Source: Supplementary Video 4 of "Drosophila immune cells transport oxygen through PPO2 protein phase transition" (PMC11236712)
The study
The authors examine haemocytes (blood cells) of Drosophila larvae, chiefly crystal cells, a type named for its crystalline inclusions, and the protein Prophenoloxidase 2 (PPO2), known from earlier work as the main component of those inclusions. They ask whether these cells have any role in how the larva handles oxygen.

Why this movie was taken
To follow PPO2 in living crystal cells outside the animal. Larvae carrying PPO1-Gal4 UAS-PPO2-eGFP (label: PPO1>PPO2::GFP) were vortexed with glass beads and bled into Schneider's medium in a glass-bottomed dish; cells settled for 10 min, were washed and imaged on a confocal microscope at 25 °C, with no added stimulus. The movie opens with a title card. Left panel: GFP (green), showing PPO2-eGFP. Right panel: DIC (grey), the same field in transmitted light. A clock in minutes is printed in each panel; the last frame reads 60min. No scale bar is visible. The file may contain more than one sequence or cell; this is unsure.

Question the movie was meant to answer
How is PPO2-eGFP distributed inside a living crystal cell, and does that distribution change over the recording?

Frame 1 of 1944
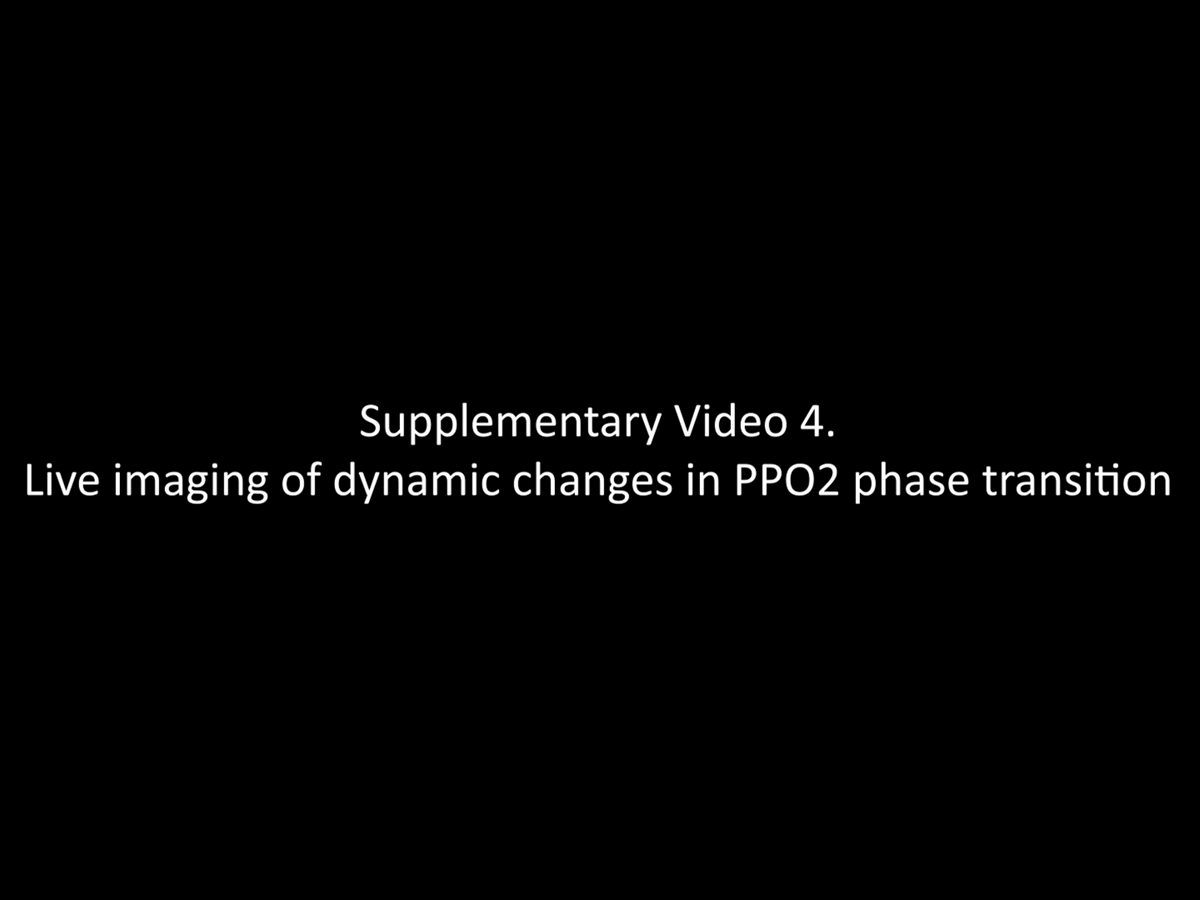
Crystal cells are a small class of Drosophila larval haemocytes that store prophenoloxidases, copper enzymes best known for making melanin when the cells rupture at a wound. They hold PPO2 at such high concentration that it packs into crystalline inclusions, which earlier work places in the cytosol without a surrounding membrane. PPO2 also belongs to the same protein family as arthropod haemocyanins, which bind oxygen reversibly at a paired-copper site, so a link between these cells and oxygen handling is plausible.

Here PPO1-Gal4 makes crystal cells produce PPO2-eGFP in addition to their own PPO2. The GFP signal will therefore report where the tagged protein is dispersed or concentrated, while DIC can show whether solid, refractile inclusions and an intact cell outline accompany it. Extra expression and the tag could themselves influence assembly. The cells have also been shaken loose from the larva and moved into medium, probably changing their oxygen, pH and ionic surroundings, so a change without added stimulus need not be spontaneous.

No cell is visible yet, so the starting state of PPO2 is unknown. The title card announces a "phase transition", which is the authors' interpretation; the recording must show whether PPO2 moves between dissolved and condensed forms, and in which direction.

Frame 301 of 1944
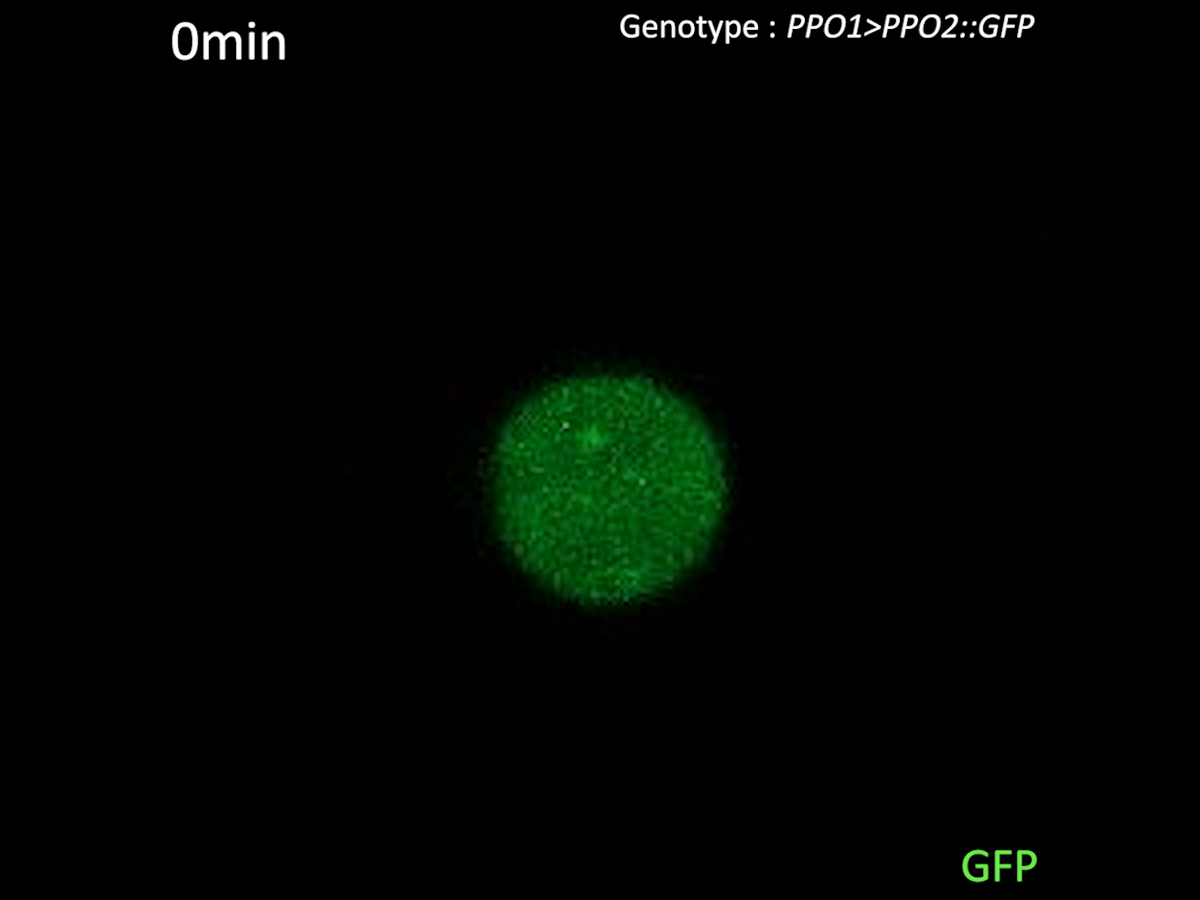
At the start of the clock, this crystal cell holds most of its PPO2-eGFP in a dispersed form: the signal fills the round cell body almost evenly, with no faceted inclusion in this plane. One small, faint patch near the cell edge is slightly brighter. It could be an early PPO2 cluster, but a single noisy frame cannot show that. The protein stops sharply at the cell boundary with little signal outside, so the cell has probably not ruptured.

Dispersed need not mean single molecules, because dimers or assemblies below the resolution limit would look the same, and crystals could lie above or below this section. No clear unlabelled nucleus appears, so either the section misses it or tagged PPO2 also enters it.

The authors label this sequence crystal assembly, which predicts that bright inclusions should grow while the surrounding signal falls. Without DIC here, refractile crystals cannot be checked.

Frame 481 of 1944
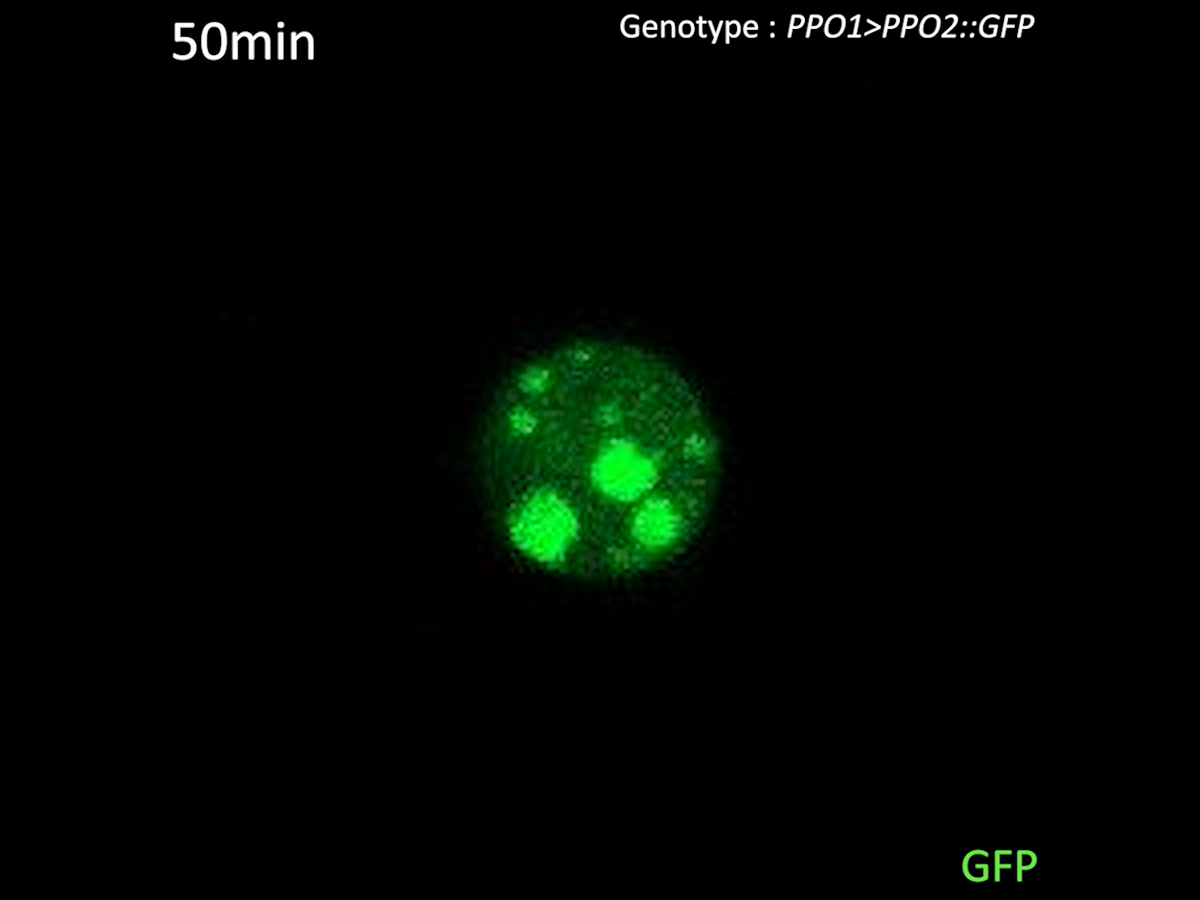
PPO2-eGFP is condensing from the dispersed pool into discrete inclusions inside an intact crystal cell. For the first 20 min the protein stays mostly dispersed, with only faint clusters, one of them near the cell edge where a large inclusion later stands. By 25 min three bright inclusions are present; they enlarge through 50 min while smaller ones appear and brighten around them.

A slow start followed by growth at nearly fixed sites suggests nucleation and then addition of PPO2. No inclusions visibly fuse, and the small ones keep growing rather than being consumed by the large. Whether the dispersed pool pays for this growth is less clear. The signal between inclusions ends only modestly below its start, by roughly 15% at most and hardly at all in some regions. Inclusions filling about a twentieth of the cell's volume might need no more than that, so recruitment of existing protein is plausible, but new synthesis is not excluded. The whole cell also dims to just over half at 15 min and then recovers, which points to a passing change of focus.

PPO2-eGFP in the section rises by about a third overall, so protein probably enters it from above and below. The faint patch at the start did not clearly become a major inclusion. The trigger is unknown; altered pH or oxygen are candidates. The rounded outlines cannot distinguish crystals from dense droplets.

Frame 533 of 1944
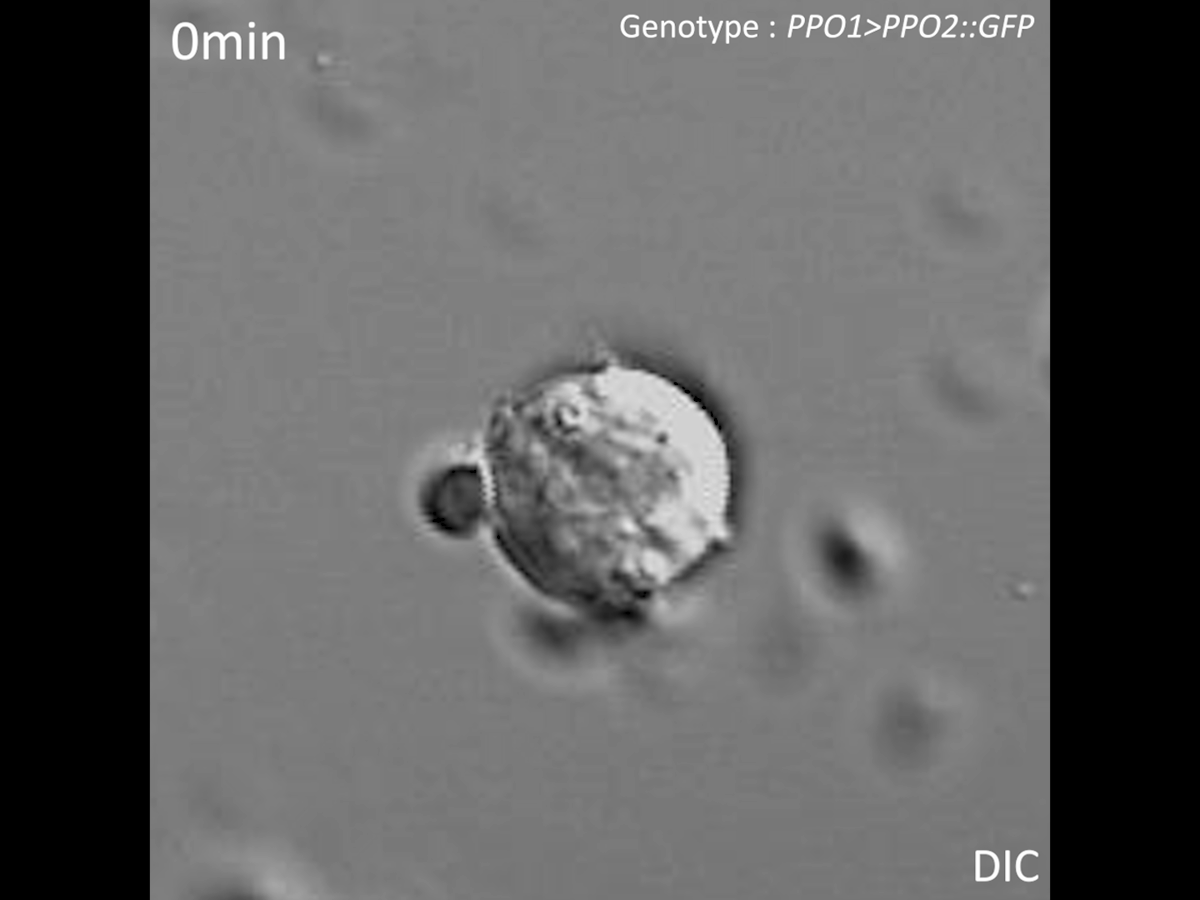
The movie has returned to 0 min in DIC, so the PPO2 inclusions have not dissolved. This is probably the same crystal cell before they formed, judging by its matching size, rounded shape and near-identical position, although no overlay confirms it.

The cell starts with no large, faceted crystal in view, which fits the dispersed PPO2-eGFP at the same clock time. Its cytoplasm holds small refractile granules, clustered near two parts of the cell edge. Because GFP was almost even then, these are more likely ordinary organelles or vesicles than PPO2 crystals, though tiny assemblies remain possible. The smooth bright flank is DIC shading, not a condensed domain.

A sharp outline supports an intact plasma membrane. The small projections and the round body touching the cell could be membrane extensions and a bleb, or a fragment from bleeding.

If the inclusions are solid crystals, angular refractile bodies should emerge at their sites after about 20–30 min.

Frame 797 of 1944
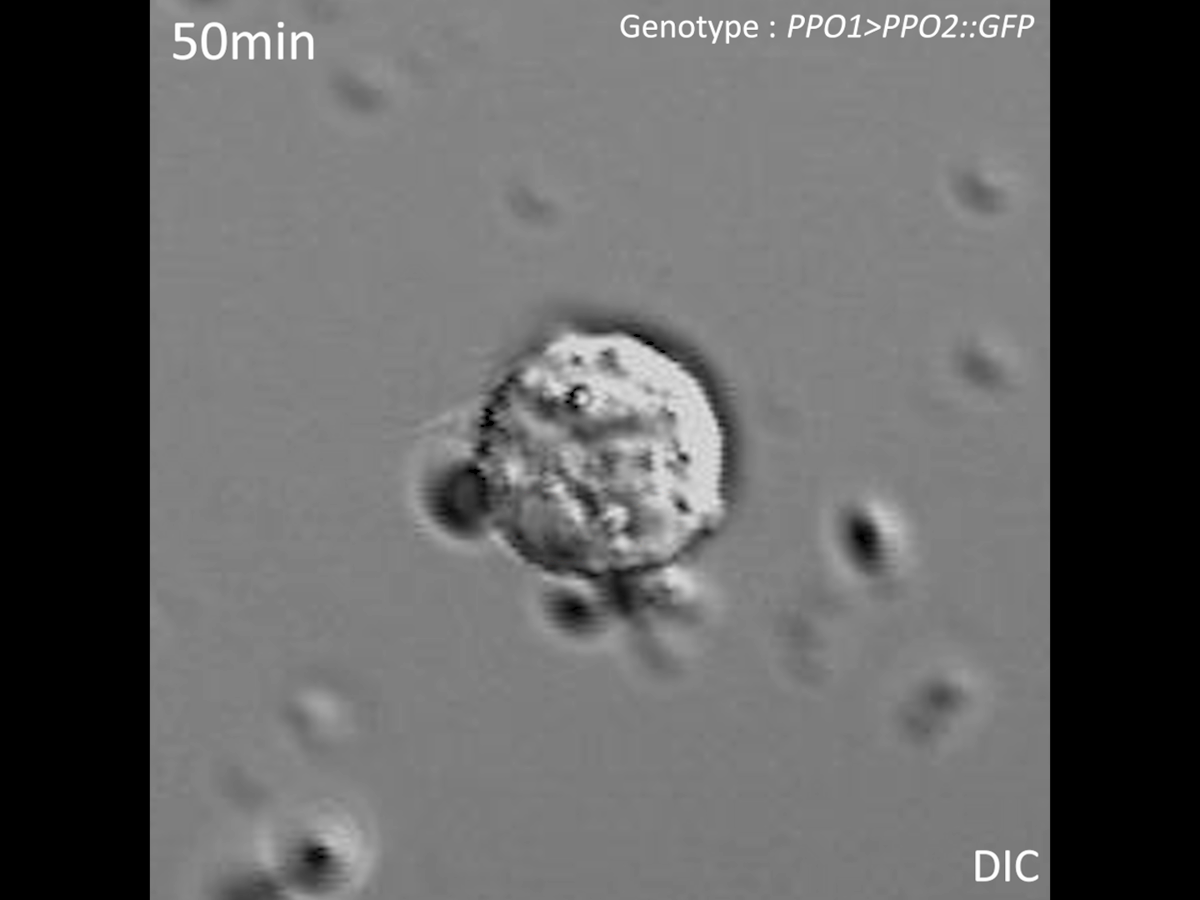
The crystal cell has gained smooth, granule-poor domains in its cytoplasm while its outline stays intact and nearly the same size, so PPO2 is probably condensing within a living cell rather than after rupture. By 45–50 min, two such areas lie near one edge of the cell. Assembling PPO2 could exclude organelles as it packs, leaving regions of uniform texture.

The polygonal outlines were drawn by the authors. Without them, the image shows only subtle boundaries, so my prediction of clearly angular refractile bodies is only partly met. Densely packed protein could still match its surroundings closely enough in refractive index to give weak contrast. A vacuole or the nucleus could also look smooth, so matching GFP positions is the key evidence.

Small granules become sharper and rearrange from 30 min, through organelle movement or focal drift. The early surface spikes disappear and a fine filament is visible later, suggesting membrane remodelling. No obvious melanin-like darkening accompanies these changes.

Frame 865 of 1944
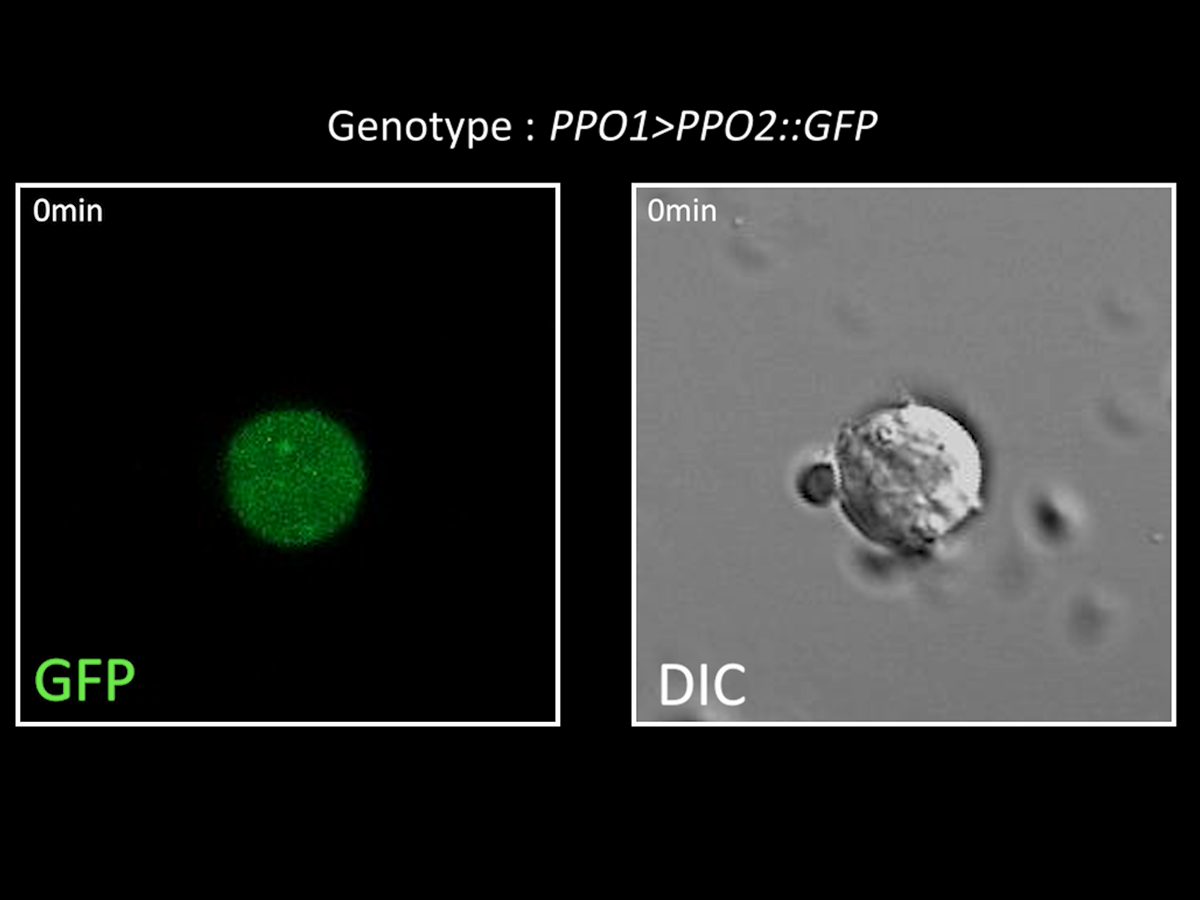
The cell has not dissolved its inclusions; the recording has restarted at 0 min, now with both channels side by side. The matching position and size support this being one crystal cell, with dispersed PPO2-eGFP extending almost to the membrane seen in DIC.

The pairing helps separate PPO2 from other cell contents. The refractile granules clustered at the cell edge have no matching bright GFP, so they are probably organelles or vesicles rather than PPO2 stores. The one faint PPO2-eGFP patch lies close to a ring-like granule, but the two do not clearly coincide. GFP is also even across the bright DIC flank, confirming that this is optical shading.

The round body touching the cell carries no detectable PPO2-eGFP, which makes my earlier suggestion of a cytosol-filled bleb less likely; a fragment from bleeding fits better, unless it lies outside the confocal section.

If the smooth domains are PPO2 inclusions, they should appear where GFP brightens, and at the same time.

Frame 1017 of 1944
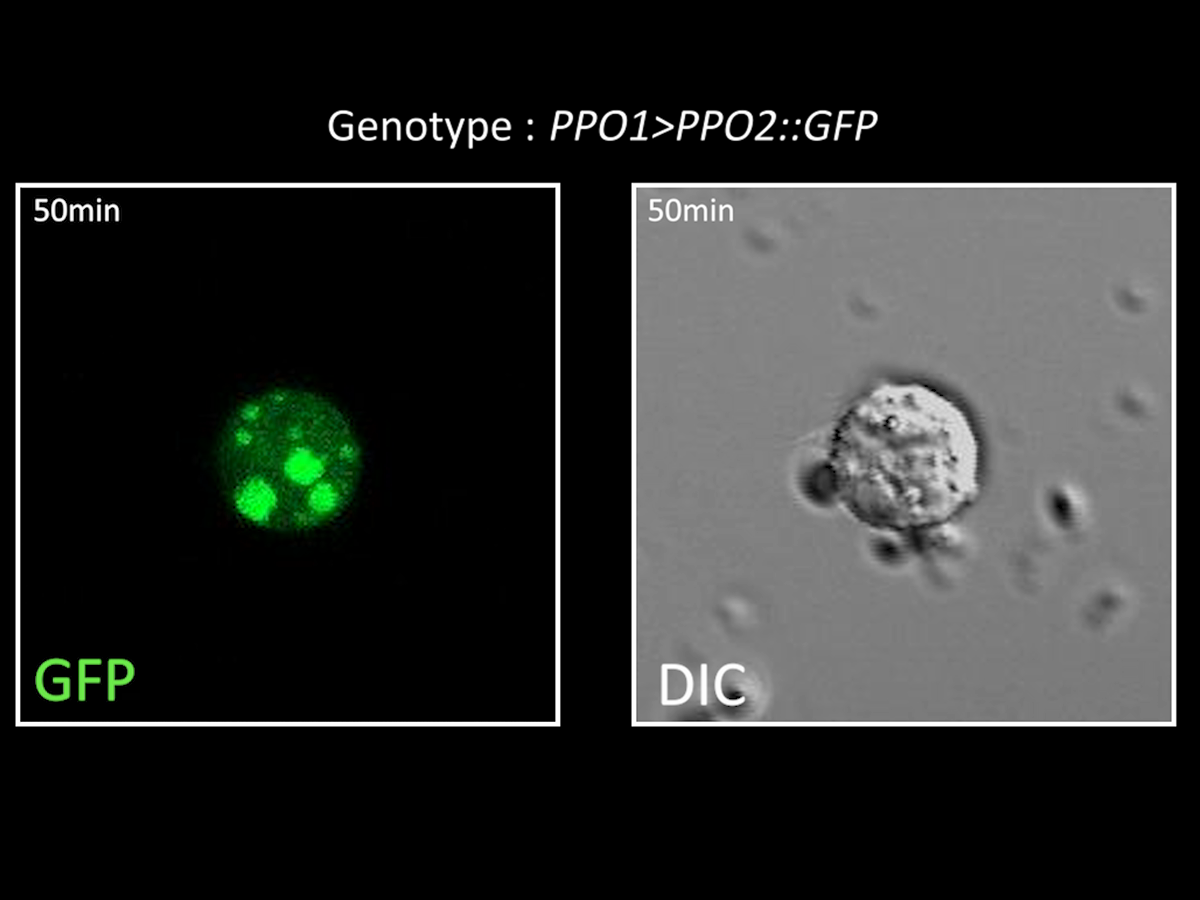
PPO2 is moving from the dispersed pool into inclusions inside a crystal cell that stays closed. The membrane outline persists and no PPO2-eGFP escapes, so rupture is not needed. Nucleation falls between 15 and 25 min. Three sites are visible by 25 min, and they enlarge nearly in place to 50 min while smaller ones appear around them, which suggests that new nuclei still form as older ones grow.

The paired channels largely pass my test. At 50 min two of the three large inclusions coincide with the two smooth, granule-poor domains seen near the cell edge in DIC. The central one overlies a rounded body with a bright rim at 30 min, but has no clear counterpart by 50 min, perhaps because it lies deeper or other material covers it. The refractile granules do not follow PPO2-eGFP, supporting their identity as organelles or vesicles.

A passing change of focus contributes at 15 min, when the whole-cell signal dims and DIC detail also softens before both recover. From 25 min the dispersed signal changes little, so depletion is weak evidence; steady growth at the same sites in both channels is the better case for real assembly. Crystalline order remains unproven, since the inclusions stay rounded.

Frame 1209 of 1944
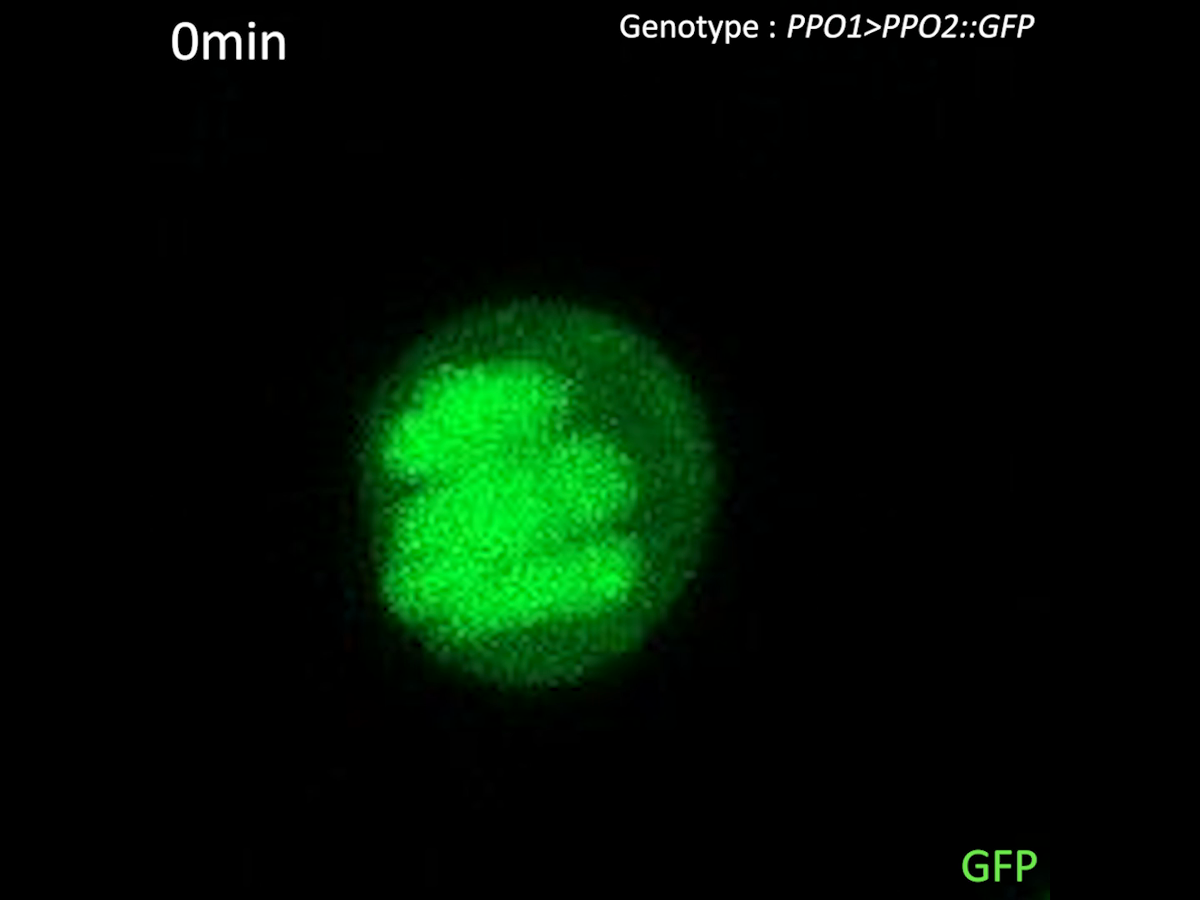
A crystal cell with most of its PPO2-eGFP already condensed now begins a second sequence, which the authors label crystal disassembly. It is probably a different cell, since its large, partly joined inclusions do not match the separate bodies at the end of assembly. These blocky masses, with some fairly straight edges, look more crystal-like than the earlier rounded ones, but GFP alone still cannot show a lattice.

A dim, even PPO2-eGFP pool surrounds them and ends at a smooth cell boundary, so condensed and dispersed protein coexist in a cell that is probably intact. The slightly darker zone beside the inclusions may be the nucleus, pushed aside by them.

With the same genotype and no added stimulus, cells can thus start in opposite states, perhaps reflecting different histories or surroundings. No disassembly is visible yet. If PPO2 dissolves, inclusions should shrink while the surrounding signal rises; bleaching would dim both, and rupture would release protein outside.

